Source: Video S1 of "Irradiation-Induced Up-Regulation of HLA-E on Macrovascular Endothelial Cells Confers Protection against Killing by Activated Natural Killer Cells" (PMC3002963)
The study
The authors compare human primary and immortalized endothelial cells from large and small vessels, with and without irradiation, and test how they interact with resting natural killer (NK) cells and with NK cells activated by an Hsp70 peptide (TKD) plus IL-2.

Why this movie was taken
It is the resting NK cell condition, to be compared with films of activated NK cells. HMECs (immortalized human dermal microvascular endothelial cells, not irradiated) were seeded in a culture insert overnight, then unstimulated human NK cells were added. Single panel, greyscale transmitted light, no fluorescent marker, 10x; no scale bar. The caption gives an effector-to-target ratio of 10:1, the methods 5:1. The text states 6 h of filming at 20 s intervals, but the printed clock appears to run from 0 to about 7 h 50 min over 472 frames, about 1 min per frame. No label in the frames names the treatment or the cell types; identification rests on the caption and file order.

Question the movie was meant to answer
How do the cells in this co-culture move, contact one another and change over several hours?

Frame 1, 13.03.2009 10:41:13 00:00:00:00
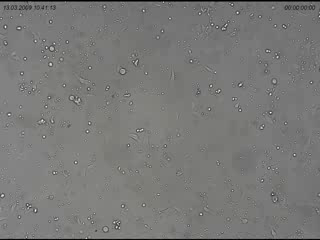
This co-culture tests whether resting NK cells tolerate or attack healthy microvascular endothelium. The HMECs adhere and spread thinly on the dish, so in transmitted light they appear as faint spindle or polygonal outlines with grainy cytoplasm. The small, round, refractile cells are probably NK cells, though no marker confirms this.

From other work, NK cells crawl over potential targets, adhere through integrins such as LFA-1 binding ICAM-1, and weigh activating signals against inhibition from HLA class I. When activation wins, they release perforin and granzymes. Resting NK cells usually kill weakly, whereas TKD plus IL-2 primes them, notably against cells displaying membrane Hsp70. This film therefore provides the unprimed baseline: do contacts form, do they last, and do HMECs round up or die afterwards?

At the start, the HMECs appear sparse and mostly spread, with no continuous monolayer evident. Most small round cells lie singly or in twos and threes, some over or beside HMECs; settling by gravity could explain this as well as adhesion. A few larger round cells are probably HMECs that are dividing, poorly attached or dying. Because they are present at time zero, their rounding cannot simply be credited to NK attack. One frame cannot reveal motility or killing.

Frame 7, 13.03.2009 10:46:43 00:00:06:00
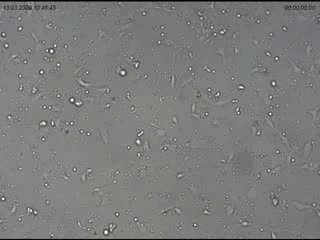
The small round cells, probably NK cells, are already shifting independently, while the HMECs hold their positions. One cell below a large round cell moves steadily away by roughly two to three of its own diameters, and other small cells change spacing. Meanwhile the larger round cells and a nearby HMEC spindle stay almost fixed, so stage drift alone cannot explain the movement. Actin-driven amoeboid crawling is likely, though loosely attached cells can also roll in convection soon after being added.

The abrupt appearance of many HMECs is a focus change, not sudden spreading. It corrects my first note: the HMECs are more numerous than they seemed, though still separated by gaps.

Several small cells lie against HMECs, but five and a half minutes cannot distinguish stable conjugates from chance proximity. No spread HMEC clearly rounds up or breaks apart. That is expected whether or not killing follows, because lysis often takes longer than this.

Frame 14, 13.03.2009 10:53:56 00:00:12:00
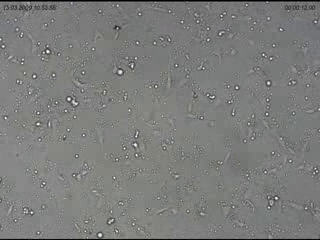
The small round cells, probably NK cells, are still sampling this sparse endothelium, and some now pack against one another while the spread HMECs stay put. Near the bottom of the culture, about five small cells beside a large round cell draw together into one compact body by about 10:52; a passing small cell touches it for two or three minutes and leaves. The compact body ends two to three small-cell diameters further from the large cell, which itself shifts much less. Cell-to-cell stickiness plus crawling members could do this, though convection could also move a loose aggregate.

Beside an oval, rounded cell near the lower right edge, a bright round cell comes in blurred around 10:50, is sharp and touching by about 10:52, and is still there two minutes later. Coming into focus as it lands suggests settling from above rather than crawling. A dark clump near an HMEC spindle sharpens in the same way, as a dead cell or aggregate sinking into focus would.

No spread HMEC clearly retracts or blebs. The sudden extra graininess at the end comes with a sharper image, so it is not evidence of fragmentation.

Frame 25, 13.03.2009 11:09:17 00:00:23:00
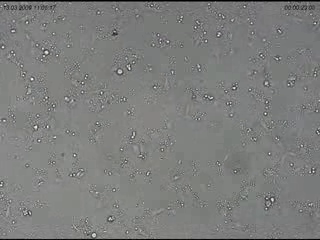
Two initially rounded, refractile cells, probably HMECs, are losing their brightness and flattening, while the small round cells, probably NK cells, keep relocating. In the middle of the culture, a bright cell with a small lobe pales within about two minutes near 10:59 and becomes a flat plate beside a similar plate that was already there. It is therefore one cell spreading next to a flat neighbour, not one cell seen splitting in two; the pair could still be daughters of an earlier division, or simply two HMECs. To its upper left, one member of a bright pair elongates and dims first, and its large round partner dims by about 11:05.

Spreading thins a cell and lowers its refractility. A leaking, dying cell can also turn pale, so the pair's fate is less certain. Small cells lie nearby, but no lasting conjugate links them to either change. Another large round cell close to small cells stays bright throughout, so proximity alone does not predict change. At lower right, the newly arrived round cell and two small cells stay against the oval cell to the end, so some contacts already outlast the brief ones.

The small cells exchange neighbours, consistent with crawling. The fading of many spread HMECs coincides with poorer focus and compression, so it is not evidence of widespread retraction or loss.

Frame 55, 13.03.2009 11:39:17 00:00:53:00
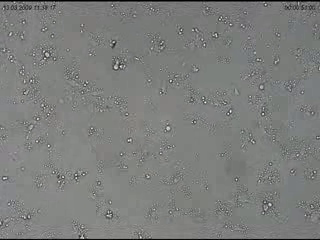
The small round cells, probably NK cells, are shifting from brief encounters to local clustering. Beside the elongated bright cell in the lower left of the culture, scattered cells converge over about 20 minutes into two groups that persist to the end. Below them, the compact body that had packed together from small cells opens into a tight rosette of distinct cells and moves up by more than its own width. It is therefore a small-cell aggregate, not a blebbing HMEC; adhesion, perhaps LFA-1 to ICAM-1, could hold it together.

Near mid-culture, a pale patch turns within minutes into a large bright round cell, between about 11:07 and 11:11, and stays round. Probably an HMEC has rounded up in place, either for mitosis or by detaching; no small cell is clearly attached to it, so NK attack is not implied.

The large round cell noted earlier for staying bright slides by most of its own width between about 11:10 and 11:20 and now has several small cells packed against it. The slide shows that it is only loosely anchored. It is somewhat dimmer but keeps its size and round outline, so nothing here indicates lysis. Most spread HMECs are too faint to judge.

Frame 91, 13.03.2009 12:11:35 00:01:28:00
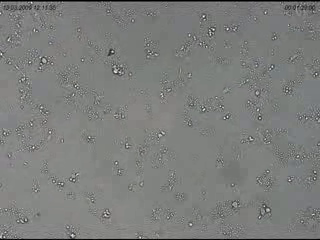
At least one HMEC has probably completed division in the presence of the small cells. The mid-culture cell that rounded up around 11:07 to 11:11 stays smooth and bright until about 12:01, then gives way by 12:05 to two smaller bright bodies lying side by side. Roughly 50 minutes of rounding followed by a two-way split fits mitosis and cytokinesis better than detachment, though respreading daughters would be the real proof. At lower right, another HMEC rounds up in place at about 12:08 to 12:11, leaving a thin process along its former footprint.

The small round cells, probably NK cells, now hold some contacts for over half an hour: both lower-left groups persist with only slight rearrangement, and the oval cell at lower right still has the same companions against it that arrived around 10:52. Between the lower-left groups and the upper-left edge, the elongated bright cell loses its brightness and leaves a pale patch bordered by small cells, probably a flattening HMEC that they skirt, although death cannot be excluded.

The large round cell in the upper cluster keeps a single round outline. From about 12:03 it looks lobed only because a small cell presses over its edge.

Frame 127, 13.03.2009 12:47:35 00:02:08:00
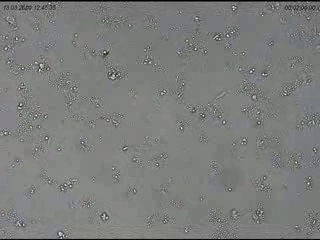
The probable division noted earlier is reaching its late stage: the two mid-culture bodies lose their brightness by about 12:25 to 12:30, as daughters would when they readhere and flatten. Their spread outlines are unresolved, so this supports respreading without proving it. The lower-right HMEC that rounded near 12:10 stays smooth to about 12:29, becomes lobed by 12:32 and is an irregular, paler knot by the end, its thin process still attached. Twenty minutes of rounding suits mitosis, but blebbing after damage could look the same.

Meanwhile the small round cells, probably NK cells, are holding contacts and reorganizing them. The two lower-left groups join into an arc, and small cells stay against the large round cell near the upper-left edge. That cell remains smooth until about 12:43, then turns smaller and irregular; furrowing, blebbing or overlying neighbours could all explain it. At lower right, the bright companion of the oval cell elongates and is no longer distinct by 12:47, after almost two hours of contact.

The cell in the upper cluster is still one round body, increasingly covered by small cells, while another on the right stays bright despite nearby small cells. Right of centre, a broad, faint probable HMEC sharpens into a long, narrow spindle. Widespread killing is not evident.

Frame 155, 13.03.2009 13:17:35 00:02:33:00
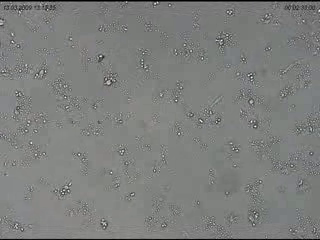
Small round cells, probably NK cells, are tightening some of their groups, while the underlying HMECs show no clear wave of collapse. In the upper right of the culture, two neighbouring clumps draw together by about 13:00 and remain one compact rosette. The lower-left arc stays open until about 13:05, then gathers into a denser clump. Adhesion between small cells, or to a shared HMEC, could hold both groups together; passive sticking to debris would look similar.

The large round cell near the upper-left edge becomes a slanted, elongated body by about 13:00 and keeps that form. It produces no visible pair of daughters, which weakens the furrowing explanation. Respreading, or distortion by the adjoining small cells, fits better, but early damage cannot be excluded. The round cell in the upper cluster is partly hidden by the small cells around it, without clear breakup. At lower right, the irregular knot left by the HMEC that rounded near 12:10 fades into a faint grainy patch by the end; flattening daughters or a collapsing cell would both look like this.

The narrow spindle right of centre persists, so it is not rapidly retracting into a ball. The whole culture also drifts slightly, so a round cell leaving the bottom edge is not a lost cell.

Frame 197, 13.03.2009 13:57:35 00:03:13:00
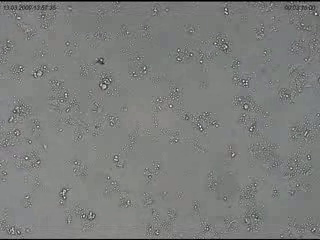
The small round cells, probably NK cells, are trading partners again and do not stay locked on one target. The lower-left clump loses members and narrows into a short chain by about 13:36, still beside its rod-like neighbour. Below it, a compact rosette moves sideways and upward by several small-cell diameters, loosening after about 13:45, while the dark clump hardly moves. Drift alone cannot explain that; probably the crawling members tow a loosely anchored cell, though a detached aggregate could also slide.

The large cells under contact look resilient. The slanted body near the upper-left edge is a bright, round cell again by the end, so my suggestion that it was respreading now looks wrong; overlapping neighbours or reversible shape change fits better. The round cell in the upper cluster emerges with a smooth, bright outline and fewer small cells over it, which argues against lysis but does not prove viability.

The narrow spindle right of centre broadens into a branched, fainter outline by about 13:35 and is barely visible by the end. Widening before it fades fits an HMEC spreading flat again better than one detaching.

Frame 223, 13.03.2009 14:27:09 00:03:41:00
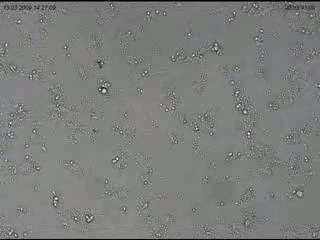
The small round cells, probably NK cells, are now lining up as well as clumping. By about 14:11 two groups above and right of mid-culture are bridged by a string of small cells. Further right, several groups draw closer along one line, and by about 14:10 a pair of small cells settles against a cell there that has stayed round since the film began; the granular texture between these groups is probably HMEC surface and compression, not more small cells. Crawling along shared HMEC surfaces or edges probably guides this, though cell-to-cell stickiness alone could also form chains.

In the lower left, the short chain compacts and shifts steadily outward with its rod-like neighbour while the dark clump barely moves, so that rod is probably only loosely anchored. The rosette below splits into two groups by about 14:22.

HMEC outcomes stay mixed. The large cell in the upper cluster remains smooth and bright despite adjoining small cells, further weakening lysis. The round cell near the upper-left edge loses its distinct outline, through flattening, overlap or death. At lower right, a pale patch beside small cells contracts in place from about 14:22 into a bright round cell by 14:27. Arrival from elsewhere is thus unlikely; mitotic rounding or detachment remains possible.

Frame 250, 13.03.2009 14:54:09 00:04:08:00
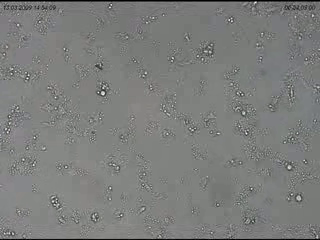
The small round cells, probably NK cells, keep remodelling their contacts, so their lines are temporary. The string bridging the two groups above mid-culture breaks by the end, leaving a compact rosette and a smaller remnant with a probable HMEC spindle between them. Near the left edge, small cells that already lie in a loose curve tighten into a row, again perhaps following an HMEC margin. In the lower left, the chain gathers into a rosette by about 14:36, then stretches into a two-row group. This suggests that members crawl around one another while still adhering, although the rod-like neighbour could be reshaping them.

Above the lower-right round cell, a bright spot at about 14:30 becomes a smooth round body by 14:36 and stays. It forms at the end of a thin process that was already faintly visible, so this is probably a spread HMEC rounding up in place; mitosis, partial detachment or contact-induced injury are all possible. The lower-right cell also stays smooth, making passing debris unlikely. The large cell in the upper cluster remains bright despite prolonged contact. No rapid lysis is evident.

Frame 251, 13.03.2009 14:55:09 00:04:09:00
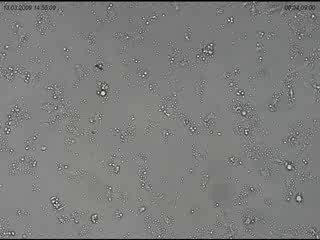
Over this single minute the co-culture is essentially unchanged: the small round cells, probably NK cells, keep nearly all their contacts, and no HMEC clearly rounds up, retracts or bursts. The bright round body that appeared at about 14:31 keeps its smooth outline and its thin processes. If those are retraction fibres, they would tie a rounded HMEC to its former footprint, which fits either mitosis or partial detachment. The large cell in the upper cluster also stays bright with small cells against it, and the elongated cell near the right side holds its shape.

Small shifts within groups, such as around the lower-right round cell, are too slight to separate crawling from jitter. That contacts persist for a minute says little about their strength, since earlier groups held for far longer before breaking up.

The sudden granularity across the culture, including between cells, comes with a refreshed, sharper image, so it is not evidence of HMEC fragmentation or newly arrived cells.

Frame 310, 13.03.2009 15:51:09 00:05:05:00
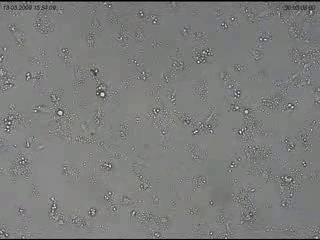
Several HMECs are changing shape together, while the small round cells, probably NK cells, keep regrouping around them. Left of mid-culture, beneath a loose cluster of small cells, a pale flat body brightens into an angular one by about 15:35, then becomes a smooth sphere by about 15:42. It forms in place, so this is cortical contraction and loss of adhesion, not arrival from above. Mitotic entry fits best, but contact-induced detachment could look the same because small cells are close by.

Near the right side, the elongated cell shortens toward one end into a compact bright body by about 15:28, becomes two equal bodies side by side by 15:44 and dims by the end. That sequence suits division, although the pair is small and respread daughters are not resolved. The lower-right round cell dims at 14:57 and within about four minutes breaks into several bright, branching lobes that fade by 15:25. Half an hour of rounding fits mitosis, but more than two lobes appear, so blebbing or overlying small cells may contribute. The round body above it stays bright until about 15:31, then turns lobed; an hour of rounding again suits division without proving it.

The large cell in the upper cluster remains smooth and bright, so prolonged contact still does not predict lysis.

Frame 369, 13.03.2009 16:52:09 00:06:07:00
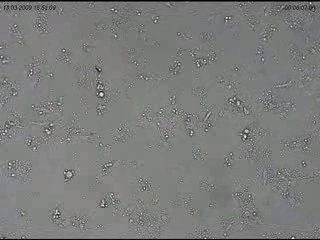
Near the right side, a probable HMEC divides beside a cell that has been round since the film began. That long-rounded cell is smooth until about 16:05; a pale body then brightens obliquely against it, rounds by about 16:17, and separates into two between 16:27 and 16:30, so that three bodies lie in a row. By about 16:48 the outer one is drawn out and paling, and a thin strand runs along the row. Some 20 minutes of rounding and a two-way split fit mitosis, though daughter outlines are not resolved. Just below, a pale round body comes up within a rosette of small cells, probably NK cells, at about 16:18. A small elongated cell seems to lie across it until about 16:47, when the body becomes two-part; division or a small cell sliding off would look alike.

Left of mid-culture, a second body brightens in place beside the smooth sphere at about 16:12, more likely a neighbour or bleb than a daughter. The sphere itself turns saddle-shaped at 16:22 and splits by 16:27, after 40 minutes round, into a lobed knot; no daughters spread clearly.

In the lower left, a large pale sphere ringed by small cells contracts out of a grainy HMEC patch between about 16:35 and 16:43. Small cells already lay against that patch, so mitotic rounding, contact-induced detachment and early injury all fit. The large cell in the upper cluster still shows no lysis.

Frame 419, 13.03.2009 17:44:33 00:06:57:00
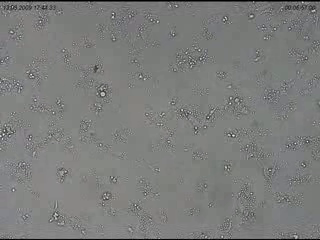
Several probable HMECs leave the rounded state, some in the way daughters would. At right, the two bodies beside the long-rounded cell lengthen, pale and merge into the background by about 17:02, as respreading daughters would, although their outlines stay unresolved. The long-rounded cell's position is still held by a smooth, round disc, with two or three small cells, probably NK cells, against it to the end. Below it, the upper part of the two-part body elongates and fades between about 17:04 and 17:20, while two or three small cells remain beside it.

The pale sphere in the lower left stays smooth to about 17:03, becomes lobed by 17:07, and is a smaller, irregular knot among small cells by the end. About half an hour of rounding suits mitosis, but the outcome could equally be blebbing or death, or crowding by small cells hiding the daughters. The lobed cell left of mid-culture elongates by about 17:00 and gives way to a grainy patch by 17:10, consistent with respreading.

Meanwhile, the two groups above mid-culture merge into one broad cluster by about 17:35, showing that the small cells still regroup late. Near the bottom left, a thin process emerges beside a clump, perhaps an HMEC extension or retraction fibre. The bright upper-cluster cell remains intact.

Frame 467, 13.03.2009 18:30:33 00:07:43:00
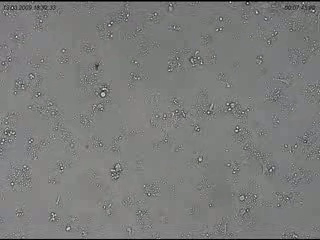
The small round cells, probably NK cells, are still building and dismantling groups late in the film. In the lower left, a flat HMEC above the upper of two separate clumps contracts from about 18:17 into a bright spindle with a long trailing process, small cells packed at its lower end. The lower clump moves up and joins them by about 18:25, and by 18:32 the spindle has shortened into a body at the top of one compact cluster. The lower clump travels about five small-cell diameters along the spindle's axis, so the contracting HMEC probably hauls its attached partners with it; crawling toward each other would also fit. The broad cluster above mid-culture thins into a row by about 18:00, then separates into a grainy group and a tight bright knot, so that merger was temporary.

Near the bottom left, the clump moves off its thin process, which stays behind, shortens into a compact body at about 18:00 and lengthens again. That shape change suggests a separate narrow cell and not a remnant. Just below, a bright round body forms by about 18:26.

At lower right, another bright round body becomes conspicuous at the end, possibly an HMEC rounding for mitosis or detaching. The bright upper-cluster cell stays smooth despite hours of contact, and no widespread HMEC loss is evident.

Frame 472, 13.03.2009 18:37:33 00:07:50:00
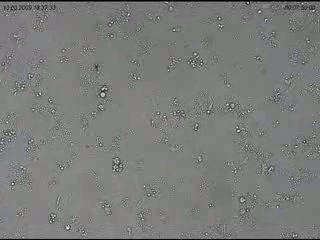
The small round cells, probably NK cells, are still crawling and exchanging contacts when the film ends. Beneath the bright upper-cluster cell, a small group comes apart: one member stretches out on the side facing away from that cell, moves a few small-cell widths toward a neighbouring grainy patch, then looks rounder again. Elongating while it travels fits active amoeboid crawling better than passive drift. Above mid-culture, the tight knot loosens into a wider group of distinct cells, while the compact lower-left cluster holds together and merely changes its outline as members rearrange.

The bright upper-cluster cell remains smooth despite prolonged contact, and the lower-right round body persists without splitting or bursting. Its rounding therefore remains unexplained.

Overall, this unprimed co-culture shows abundant, reversible contacts without a visible wave of HMEC loss, consistent with weak killing by resting NK cells. Without a death marker, sporadic lysis cannot be excluded, and the comparison with activated cells lies outside this film.

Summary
Resting NK cells test endothelium by crawling, adhering and integrating activating and inhibitory signals; from other work they kill weakly unless primed (two kills from 205 contacts with another target cell, PMC3945532). Here the small round cells, probably NK cells, begin mostly single or in twos and threes among spread HMECs (10:41). By about 11:35 they are modestly clustered. The groups remain dynamic: the lower-left arc condenses by 13:15, loosens by 13:36, and a new compact cluster forms nearby by 18:32. Some contacts last minutes; one set against an oval cell at lower right lasts almost two hours (10:52 to about 12:45).

Probable HMECs round up singly and in place. One near mid-culture rounds at about 11:07 to 11:11, becomes two bodies by 12:05 and dims by 12:30, fitting division. Another at right rounds at about 16:10, splits near 16:30 and fades by 17:02. Others round and then become lobed or flatten without clear daughters. A round cell in the upper cluster keeps its outline from 10:41 to 18:37 despite contact. No wave of HMEC loss is visible.

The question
The movie answers this partly. It shows clearly that the small cells move, collect into small groups and exchange partners: compare 10:41 with 11:35, then 13:57, 15:54 and 18:37. Larger, probable HMECs change shape more locally, through rounding, dimming and probably division (11:07 to 12:30; 16:06 to 17:02). Prolonged proximity does not reliably precede visible lysis, as the upper-cluster cell shows.

In the companion film of activated cells, small cells instead condense into dense masses, the largest roughly nine times the area of any clump here. That film also starts with about twice as many small cells, so activation is not the only difference.

The movie does not establish who touches whom, because no marker identifies cells and overlap can resemble adhesion. Poor image quality hides faint HMECs and adds granular texture around them, and no death marker excludes sporadic killing.

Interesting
1. The small cells go from nearly random spacing just before 11:00 to slightly closer than random by about 11:35, and stay that way. Adhesion to HMECs, mutual NK stickiness or chemoattraction could drive this. The clustering is mild and its cause unknown. Label both populations, film NK cells without HMECs, and block LFA-1 or ICAM-1.

2. Two cells already round at 10:41 persist for hours under small cells: the upper-cluster cell to 18:37, and one at right to at least 16:05, with a round disc still in its place at the end. They could resist killing, be arrested in mitosis, or have died while keeping their outline. Persistence is fairly certain, identity and viability are not. An endothelial marker, propidium iodide and phospho-histone H3 staining would separate these.

3. At least two HMECs probably divide amid the small cells (11:07 to 12:30 and 16:06 to 17:02), suggesting that their presence need not stop the cell cycle. Confidence is moderate because spread daughters are unresolved. Histone-GFP HMECs, filmed with and without NK cells, would confirm division and compare its frequency and duration.

